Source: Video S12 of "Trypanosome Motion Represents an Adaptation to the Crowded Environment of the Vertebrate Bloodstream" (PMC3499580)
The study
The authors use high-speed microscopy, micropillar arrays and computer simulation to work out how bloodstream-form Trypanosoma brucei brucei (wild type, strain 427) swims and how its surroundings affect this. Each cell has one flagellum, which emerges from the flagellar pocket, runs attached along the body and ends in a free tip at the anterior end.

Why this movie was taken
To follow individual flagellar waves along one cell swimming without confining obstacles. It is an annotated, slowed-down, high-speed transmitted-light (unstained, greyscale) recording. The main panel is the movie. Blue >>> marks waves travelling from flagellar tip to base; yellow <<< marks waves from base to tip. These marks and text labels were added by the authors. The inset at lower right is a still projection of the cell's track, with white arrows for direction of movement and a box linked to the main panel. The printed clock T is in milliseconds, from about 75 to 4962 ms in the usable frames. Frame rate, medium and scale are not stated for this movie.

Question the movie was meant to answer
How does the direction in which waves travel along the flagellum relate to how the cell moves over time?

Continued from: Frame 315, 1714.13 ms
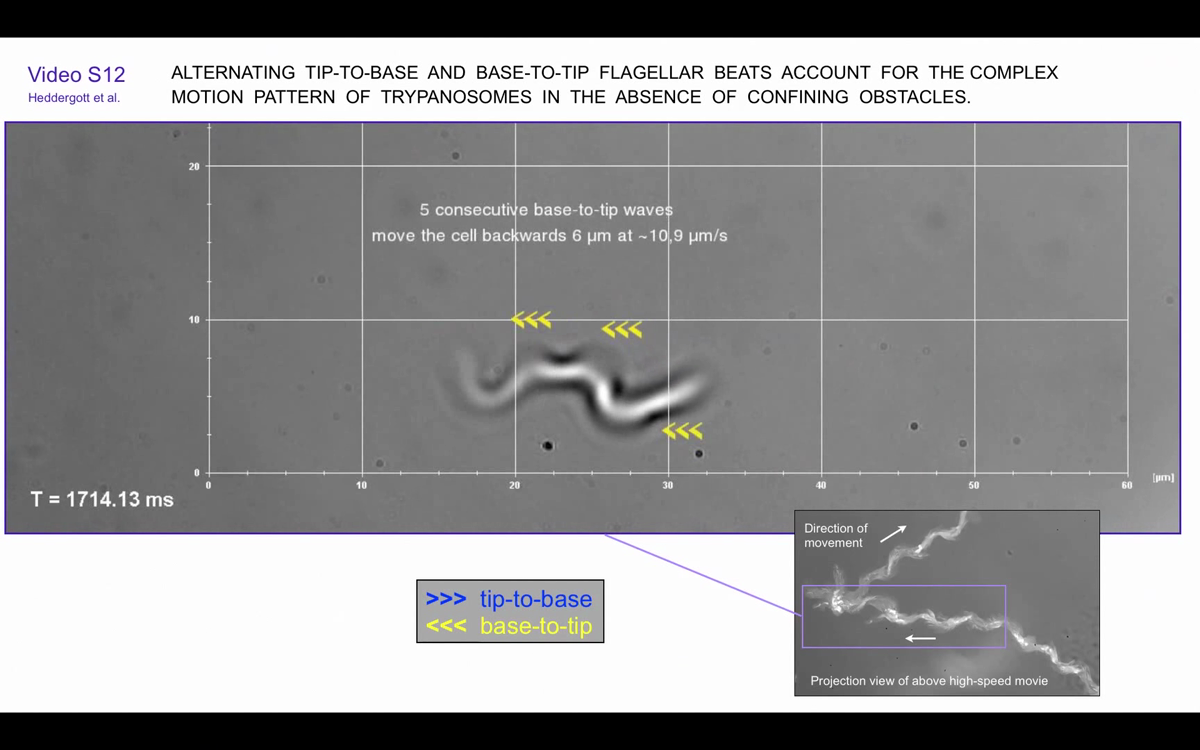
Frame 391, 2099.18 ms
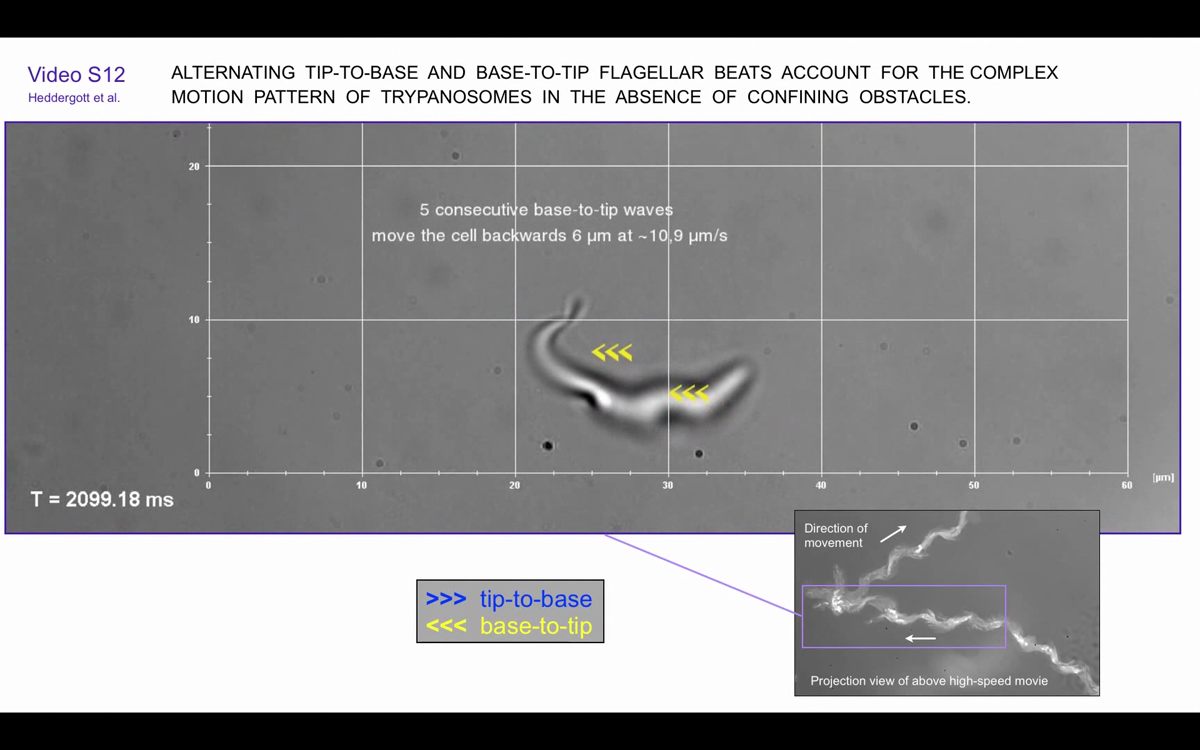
The cell keeps backing up on base-to-tip waves alone, and those waves now fold its anterior and begin to turn it. The posterior end moves about 3 µm in 385 ms, roughly 7–8 µm/s; since 1503 ms it has retreated about 5.7 µm, close to the 6 µm in the authors' caption. Until about 1960 ms the large anterior bend barely moves against the surroundings while the cell backs through it, so it travels tipward along the body and tightens into a hairpin. By 2025 ms the hairpin has opened and the tip points sideways with opposite curvature, as if the bend ran off the end and the next followed; rolling may contribute.

Two marked waves reach the anterior end about 190 ms apart, and a new one appears posteriorly by 1963 ms, roughly 250 ms after the last. The base-started rhythm is thus now about 4–5 Hz, near the 5 Hz reported for a backing *T. brucei* among blood cells (PMC4752354). The thick posterior kinks sharply at 2025 ms, so it can bend substantially. Backing thus probably helps reorientation by swinging the flexible anterior off the old path; a new heading is not yet established.

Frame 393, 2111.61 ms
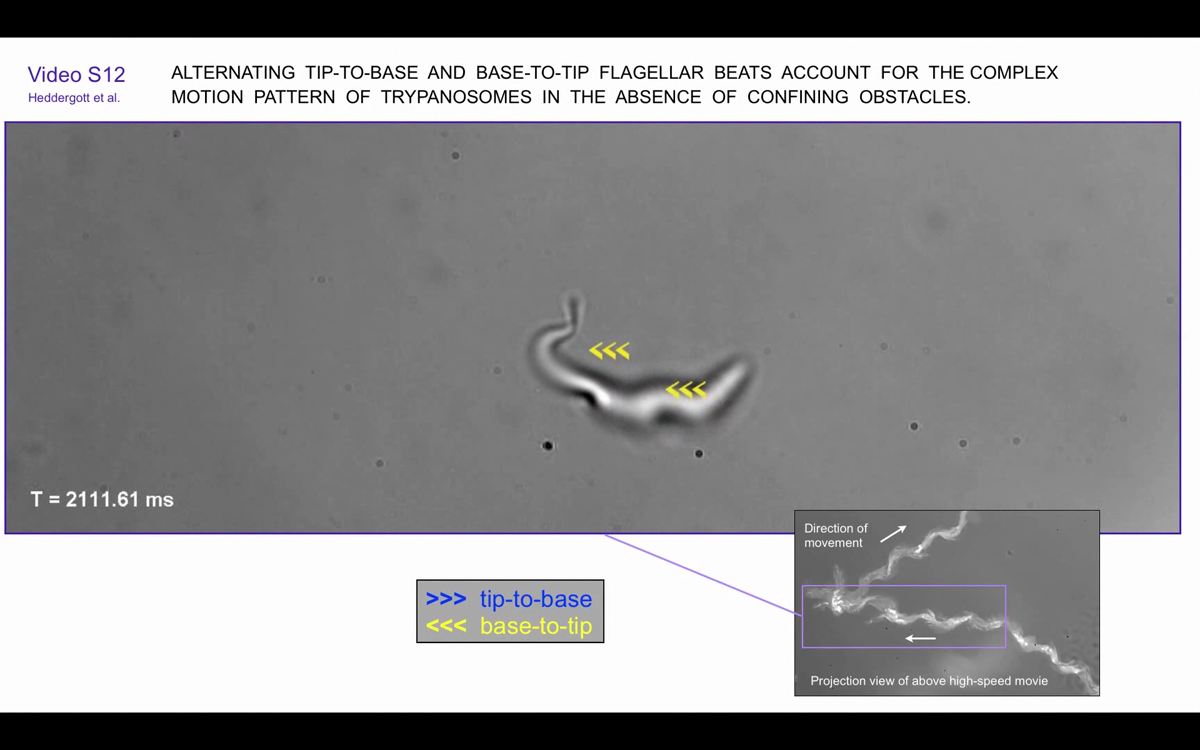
The cell stays in its base-driven state by the authors' marks, while the flagellar tip bends more tightly. In 12 ms the leading anterior arch rounds up slightly, and the opposite bend just behind the tip sharpens from a gentle curve into an elbow, leaving the last stretch of flagellum nearly perpendicular to the old path. The elbow lies a few micrometres ahead of the leading base-to-tip mark, so it may be a new bend begun at the tip rather than the arriving wave; a small roll could also sharpen it in projection. The thin, free tip probably bends this easily because no cell body stiffens it.

Both marked waves move tipward by about 0.2–0.4 µm, roughly 15–30 µm/s by my estimate. A small indentation beside the posterior mark shifts the same way, so that wave may now be bending the thick body. The posterior end shows no clear displacement, but 10.9 µm/s predicts only about 0.14 µm, so this does not show that backing has stopped. No tip-to-base wave is marked.

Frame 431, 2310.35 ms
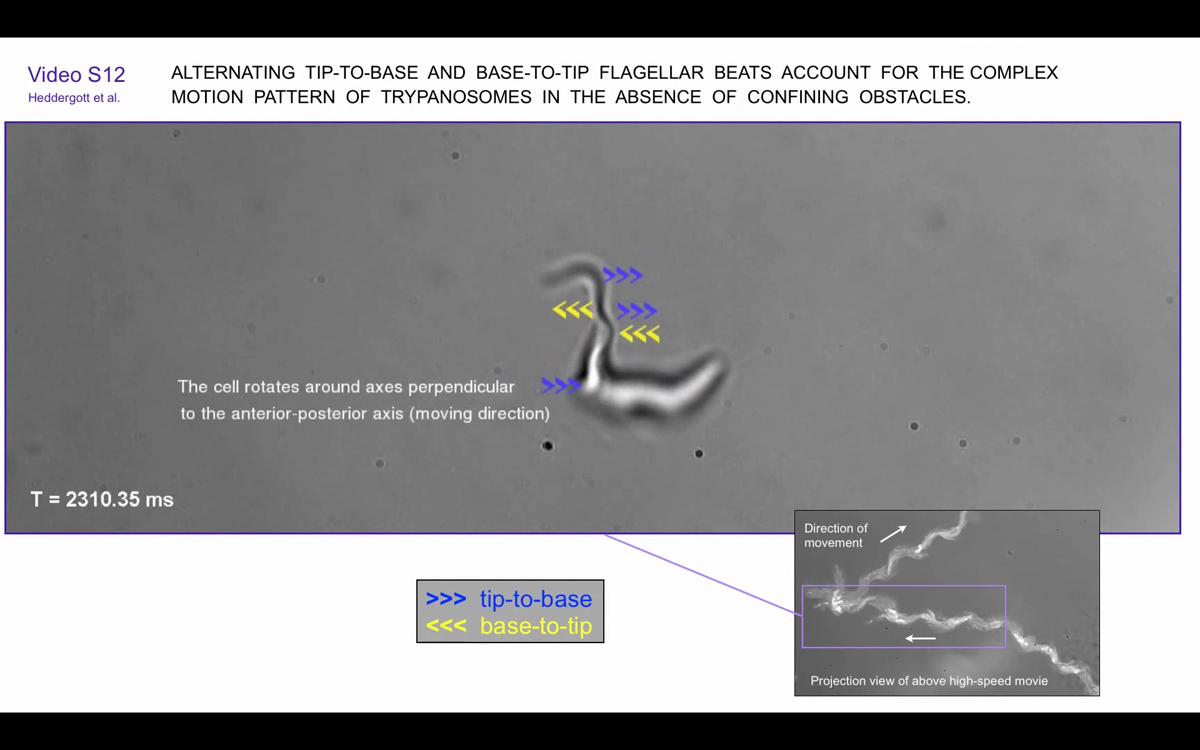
The cell begins to turn because tip-to-base waves have restarted while two earlier base-to-tip waves are still travelling. The authors mark the first tip-started wave at about 2124 ms, a second by 2161 ms and a third by 2211 ms. No new wave appears at the posterior, so initiation has probably passed back to the flagellar tip. The tip hooks at about 2211 ms, straightens, and hooks again by 2273 ms, roughly consistent with the fast forward beat.

The posterior end stops backing and creeps anteriorly by about 2 µm. The rounded anterior arch sharpens into a nearly right-angled corner that shifts toward the posterior, while the anterior lengthens sideways. Two tip-to-base marks almost overlap near this corner at 2236 ms, suggesting that waves slow or merge where they meet the thick body (my guess).

The authors' caption describes rotation across the long axis, but the posterior half still keeps nearly its old orientation. So far the turn is mostly bending: the anterior points off the old path, roughly toward the side where the inset's departing track lies.

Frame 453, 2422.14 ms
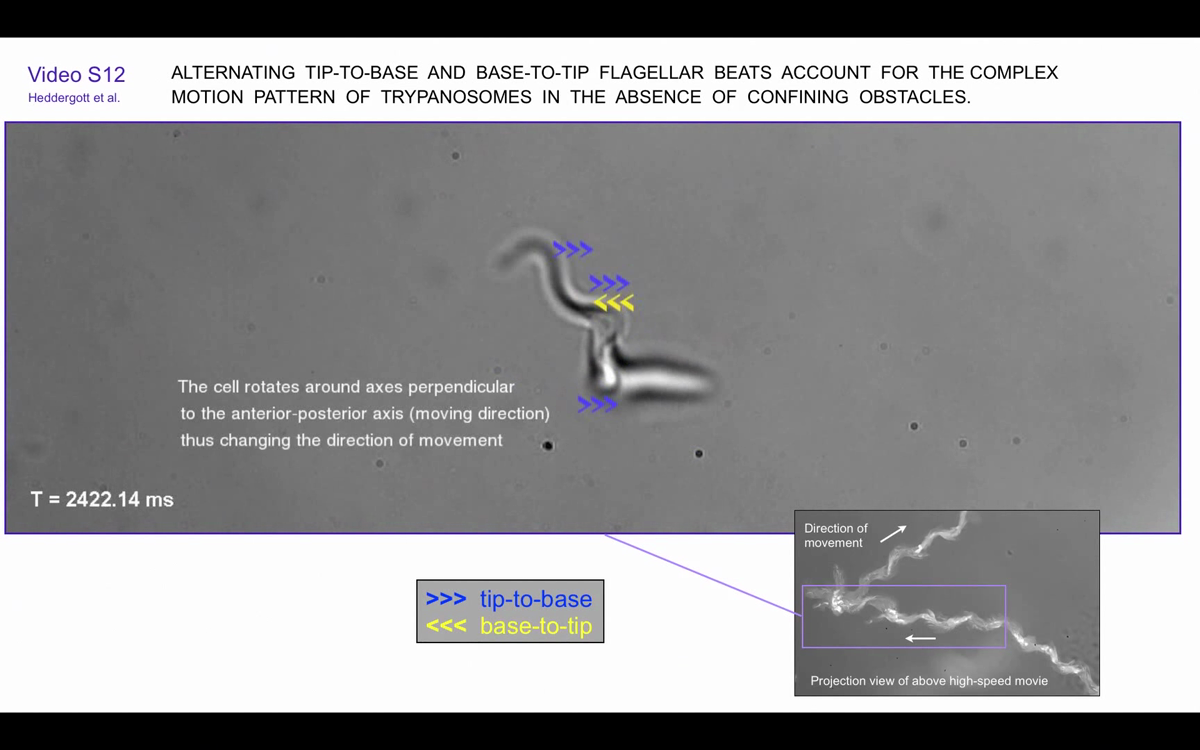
The cell now has its forward beat back at full tempo, pulling the anterior onward while the posterior lags. The tip hooks at about 2310, 2360 and 2422 ms, or roughly 18 Hz, close to the stated 19 Hz.

One base-to-tip wave leaves at the tip by 2360 ms. The other keeps creeping tipward, and the marks show a forward wave meeting it at 2335–2360 ms, then continuing to the mid-body corner at near its usual speed. Opposing waves can thus pass each other. At the corner an older forward wave creeps on at only about 20 µm/s, which supports my guess that waves slow at the thick body. The forward wave arriving behind it stops being marked by about 2410 ms while still some 4 µm away, so it probably faded or merged there without a visible meeting.

The tip advances about 3 µm, the posterior end hardly at all. The bent posterior straightens in projection, probably mostly by rolling. The anterior now slants partly back toward the old heading, so the caption's change of direction remains incomplete.

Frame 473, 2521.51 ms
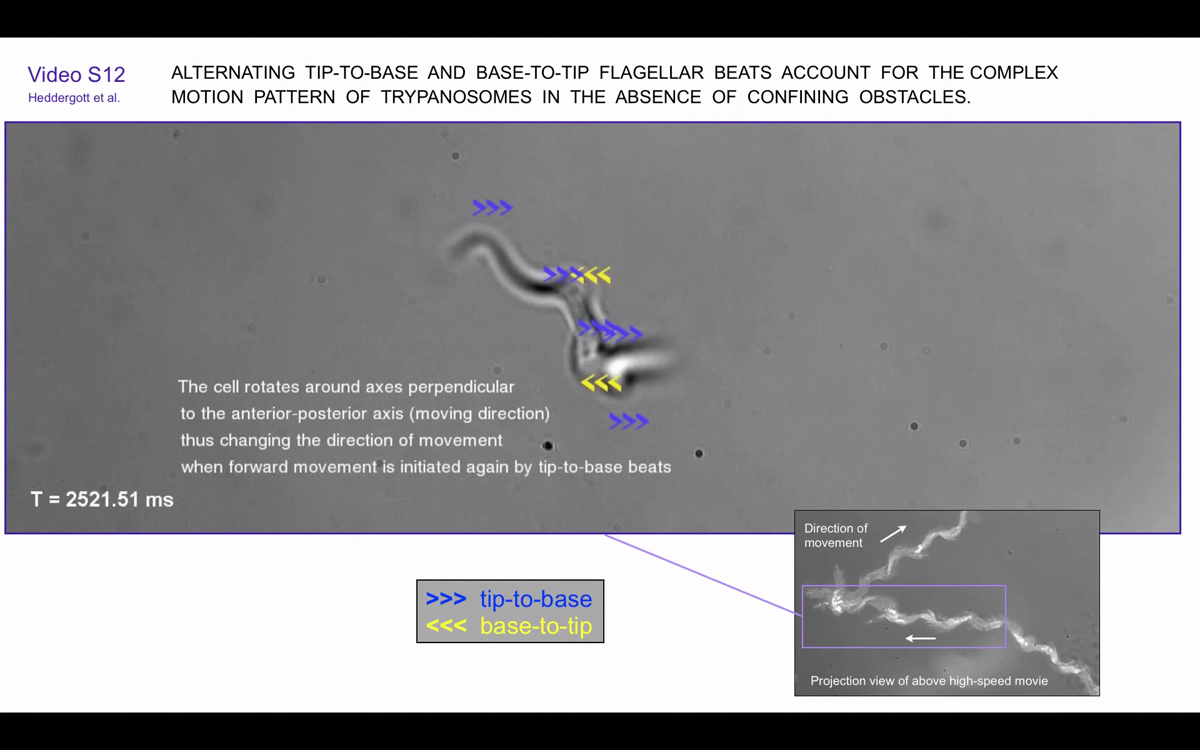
The restarted forward beat now carries the whole cell, not just its anterior. The tip hooks at about 2422, 2472 and 2521 ms, a steady 20 Hz. The tip continues forward, and the posterior end, which had lagged, now appears to keep pace. The bend joining the two moves much less, so part of the posterior's gain is probably foreshortening: its rear blurs and shortens as if tilting with the roll.

Forward waves cross the surviving base-to-tip wave one after another, strengthening the view that opposing waves can pass. That counterwave advances little beyond the cell's own movement, while forward waves bunch just behind it.

A new base-to-tip wave is marked at the deep body bend by about 2459 ms, where a forward wave had just arrived. This fits partial reflection there, though independent initiation is possible. My inference that initiation had passed fully to the tip was therefore too simple. The anterior still has not taken the departing track's heading.

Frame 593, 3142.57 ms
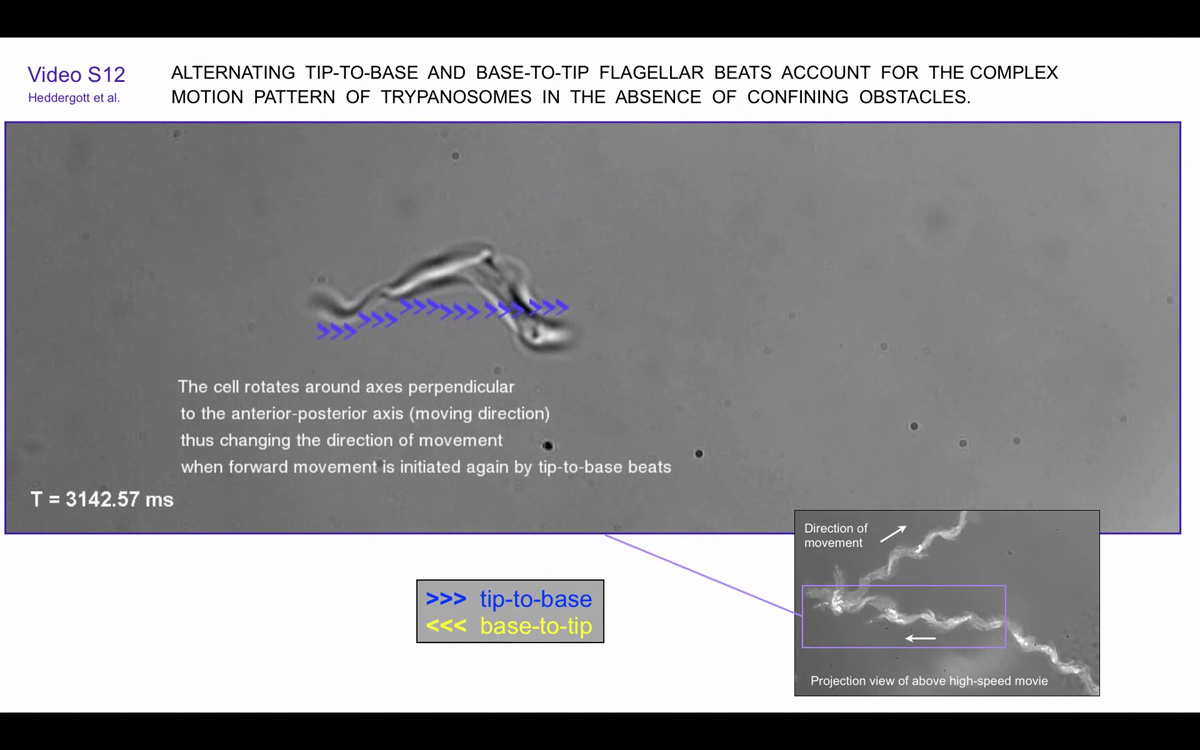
The cell regains a purely tip-driven forward run after base-started waves briefly compete again. By 2733 ms the authors mark only one tip-to-base wave against two base-to-tip waves. The leading counterwave is last marked at about 2770 ms, well behind the tip, so it probably died out or was cancelled: opposing waves do not always pass intact. The second is last marked at about 2869 ms, just as a forward wave meets it. After that no counterwave is marked, and forward marks build up to six by 3143 ms, a full wave train.

The tip gains about half the cell's projected length overall, but little between 2733 and 2944 ms, although tilt at 2944 ms probably exaggerates that stall. The posterior bend advances clearly only after about 2733 ms. The posterior appears as a bright knob, then a tapered end again, consistent with rolling.

The anterior again points along the incoming path, and the inset's compact turning region seems to lie just ahead. Earlier notes expected the departing heading too soon: this was probably a jog, not the main turn.

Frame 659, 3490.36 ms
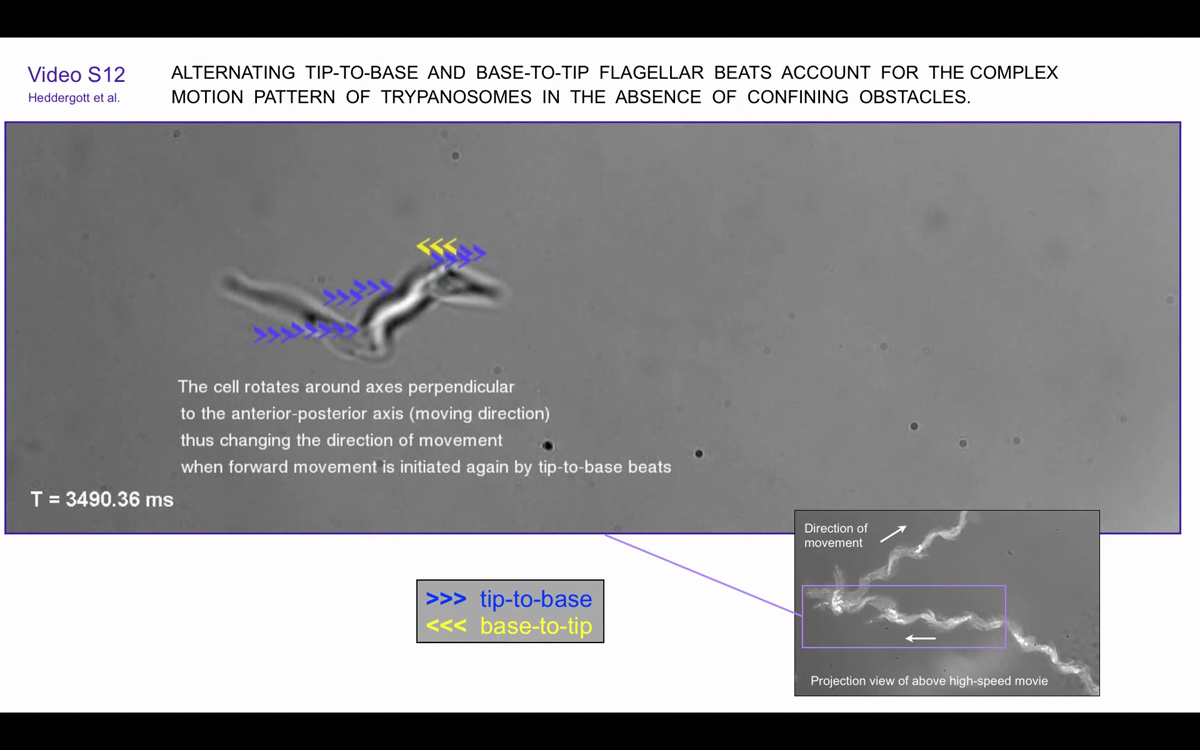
The cell is still running forward on tip-started waves, but a base-started wave has returned as it reaches the compact turning region of its track. The tip gains about a third of the cell's projected length and the posterior end about a quarter; the tip slows over the last 100 ms. One forward mark passes beyond the posterior end at about 3254 ms, suggesting that some waves travel the full body rather than dying at the thick part.

The base-to-tip wave is first marked beside the posterior end at about 3292 ms, which favours initiation near the base over mid-body reflection here. It then moves two to four times as far as either cell end, while forward marks pass it, so it has not stopped the run.

The single arch becomes an S: a second deep bend forms by mid-body, the anterior swings across, and the posterior comes nearly into line. Rolling probably contributes. No departing heading is established.

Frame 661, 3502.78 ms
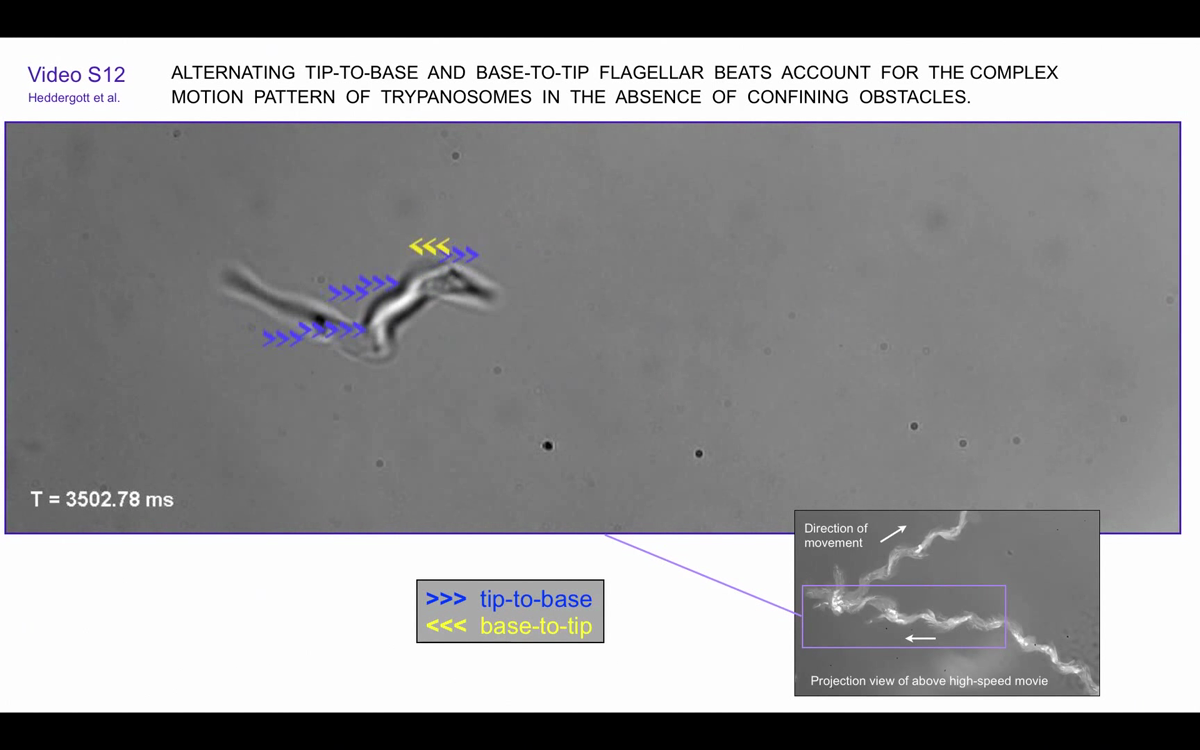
The cell stays in the mixed state, with a full tip-started wave train running against one base-started wave. Only 12 ms has passed, about a quarter of a forward beat, so no turn could be expected yet. The anterior forward marks and a dark kink beside them shift roughly half a micrometre toward the posterior. The free end of the flagellum swings slightly sideways, probably as the next bend develops.

The posterior end advances by a few tenths of a micrometre while the tip gains no clear ground, and the deep mid-body bend stays nearly fixed. The rear is therefore closing up on a stationary bend, although a small roll could contribute. The base-to-tip mark moves tipward only slightly farther than the posterior end itself, so its direction still rests on the authors' tracking.

Of two overlapping forward marks in the posterior, the rear one is gone, short of the posterior end. That wave probably faded or merged in the thick body, so travel along the full body is not the rule.

